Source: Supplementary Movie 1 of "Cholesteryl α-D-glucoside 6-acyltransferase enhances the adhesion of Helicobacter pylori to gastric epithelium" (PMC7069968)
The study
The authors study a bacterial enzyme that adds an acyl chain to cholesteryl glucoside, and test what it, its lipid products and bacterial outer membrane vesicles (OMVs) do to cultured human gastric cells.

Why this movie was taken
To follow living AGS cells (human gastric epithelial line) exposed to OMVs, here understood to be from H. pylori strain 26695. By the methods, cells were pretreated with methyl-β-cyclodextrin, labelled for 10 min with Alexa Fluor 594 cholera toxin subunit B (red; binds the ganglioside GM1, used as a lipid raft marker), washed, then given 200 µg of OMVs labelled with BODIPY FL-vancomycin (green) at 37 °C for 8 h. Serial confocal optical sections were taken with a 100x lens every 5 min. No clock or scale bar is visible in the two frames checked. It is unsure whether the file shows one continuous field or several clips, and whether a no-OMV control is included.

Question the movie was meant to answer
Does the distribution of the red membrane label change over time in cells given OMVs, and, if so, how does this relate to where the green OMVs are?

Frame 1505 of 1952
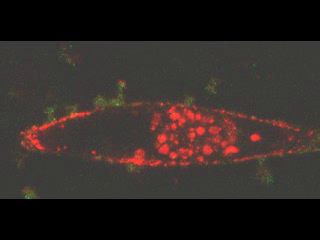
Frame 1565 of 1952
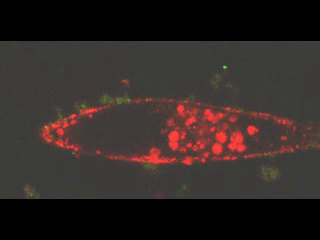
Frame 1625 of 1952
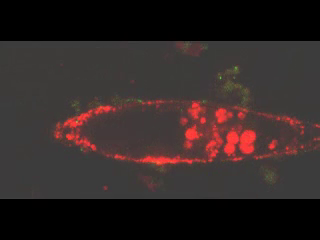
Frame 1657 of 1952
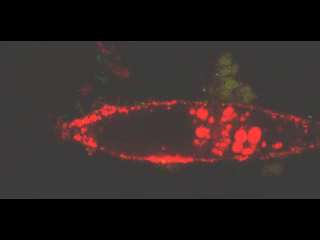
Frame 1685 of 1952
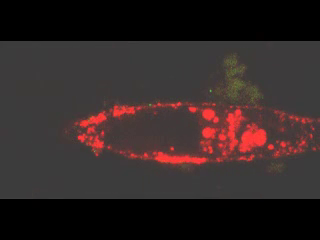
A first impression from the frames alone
GM1 band grows on the edge that loses its OMVs, while the edge with most OMV material stays thin. Seen: the lower patch first lies beside a small aggregate, then lengthens and thickens as that aggregate fades. The far larger mass on the opposite edge has only thin, beaded label under it throughout. Inference: either gathering is a delayed effect of delivered lipid or enzyme that outlives the vesicles, or aggregated vesicles transfer little lipid. The band may also be unrelated to OMVs. The inverse relation is more informative than simple overlap.

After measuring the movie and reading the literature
Raft-label band outgrows its fading vesicle clump
In the one gastric cell shown with wild-type bacterial vesicles, a bright band of membrane-raft label began at a small vesicle clump and spread mostly along an edge where no vesicles were seen, while the edge under a much larger clump gained none; whether vesicles caused this is untested, because a clump not touching the cell faded too and the view through the cell was changing.

What cannot be tested comes first: there are no z-stacks, no wash-out of vesicles, no lipid or enzyme tracer, and only one cell with wild-type vesicles. The cause of the band is therefore open.

What is seen, in that one cell and 15 different images, is a patch of GM1 label on the lower edge growing from 95 px to about 950-1,000 px. No bright object in the sampled control images exceeds 41 px. The band begins on a small vesicle aggregate, and the aggregate stays faintly visible under it for about 9-10 of the 15 images. So the first reader's phrase, an edge that loses its vesicles, fits only the last third. Most extension is leftward, where no vesicles were seen in this section. The largest vesicle mass reaches the upper edge only from about frame 1657-1717, and the membrane beneath it shows no gain.

This does not make an inverse rule. Of five scorable early contacts, two later gained more than the median of the outline, one was near it and two lost label. Neither early nor late green predicts gain (rho -0.04 and -0.18, both p > 0.4), although power is low and the red is clipped. An aggregate that does not touch the cell fades on a similar course, so fading is not evidence of delivery.

My preferred explanation, at about even odds, is that internalised toxin B collects under the membrane while the cell changes shape or height. The nuclear section shrinks by about 60% and the band thickens inwards with bead-like bodies. Three results count against it or fail to support it: the band's outer edge stays equally sharp in all 15 images, step-by-step changes of band and nucleus hardly correlate, and the two fades agree in trend more than in step. That the band is vesicular is inferred, not shown. Vesicle-seeded raft gathering remains a strong rival.

The paper states that clustering became evident only where vesicles were attached and cites this movie. The band's origin agrees; its extension and the quiet edge under the largest mass do not plainly agree. None of the six main figures nor Supplementary Fig. 2 plots vesicle position against the label. Fig. 1b shows thick, uneven GM1 rims with lipid alone and no vesicles, so such rims do not need a vesicle at the site. The nearest other paper, PMC6024656, shows GM1 signal rising after pure lipid. What remains new is a caution about one movie, not a mechanism.

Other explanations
1. Local OMV-driven raft gathering as the authors propose, with later spread (about 30%). For: begins on an aggregate and overlaps it 9-10 of 15 images; one upper-left contact gained strongly (91st percentile); no band in 2 of 2 control cells. Against: only 2 of 5 early contacts gained above the outline median and 2 of 5 lost red; no relation around the outline; patch present in the first image, so order unknown.
2. Delayed effect of delivered lipid or enzyme (about 10%). For: growth continues after green is undetectable. Against: fading is not specific to contact; the dye does not report lipid or enzyme. Wash-out test cannot be run.
3. Large aggregates transfer little (about 10%, can coexist with the above). For: 1 of 1 large mass, no gain over about 10 images. Against: late arrival, different region.
4. Pure focus or display artefact (about 5%). For: clipping; noise pattern changes at frames 1597-1625. Against: constant edge fall-off, steady growth, constant median background.
5. Green bleaching as sole cause: disfavoured; the mass keeps peak green 36-52 from frame 1625, although it may be newly arrived material.

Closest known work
Nearest: PMC7069968 (source, opened): same movie; states clustering where OMVs attach. Left as new: in the 1 cell shown, most of the band's extension lies where no OMV is visible, and the largest contact shows no gain.
PMC6024656 (opened): toxin-labelled living AGS cells given pure acylated cholesteryl glucoside; GM1 signal rises. Same label and cells; no OMVs, no site comparison.
PMC8549234 (passages opened): acylated cholesteryl glucoside enters early endosomes and lysosomes; overlap with raft puncta. No OMV tracking.
PMC8069053 (passages opened): 26695 OMVs enter AGS cells by endocytosis, about 71-76% internalised. No GM1 imaging.
PMC11057186 (passages opened): acyl-chain dependence of raft clustering. No OMV position.
PMC8209009 (abstract only): toxin B itself enlarges GM1 domains.

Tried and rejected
Went against my reading: constant outer-edge fall-off weakens a focus-change account of the band; image-to-image changes in band and nucleus barely correlate (-0.28); the two aggregates' fades match in trend more than in step (0.49). My earlier statement that the upper-left contacts all precede thickening is withdrawn: one of those three contacts lost red (1st percentile), one gained moderately (61st), one strongly (91st).
Failed measures: an edge-based thickness gave zeros after frame 1745 although the band is visible, replaced by the bright-run measure, which detects it. First outline masks failed at time points 0 and 2; those areas are not used. Cortex width under the mass is contaminated by vacuoles. Gain at the clipped band start is a lower bound.

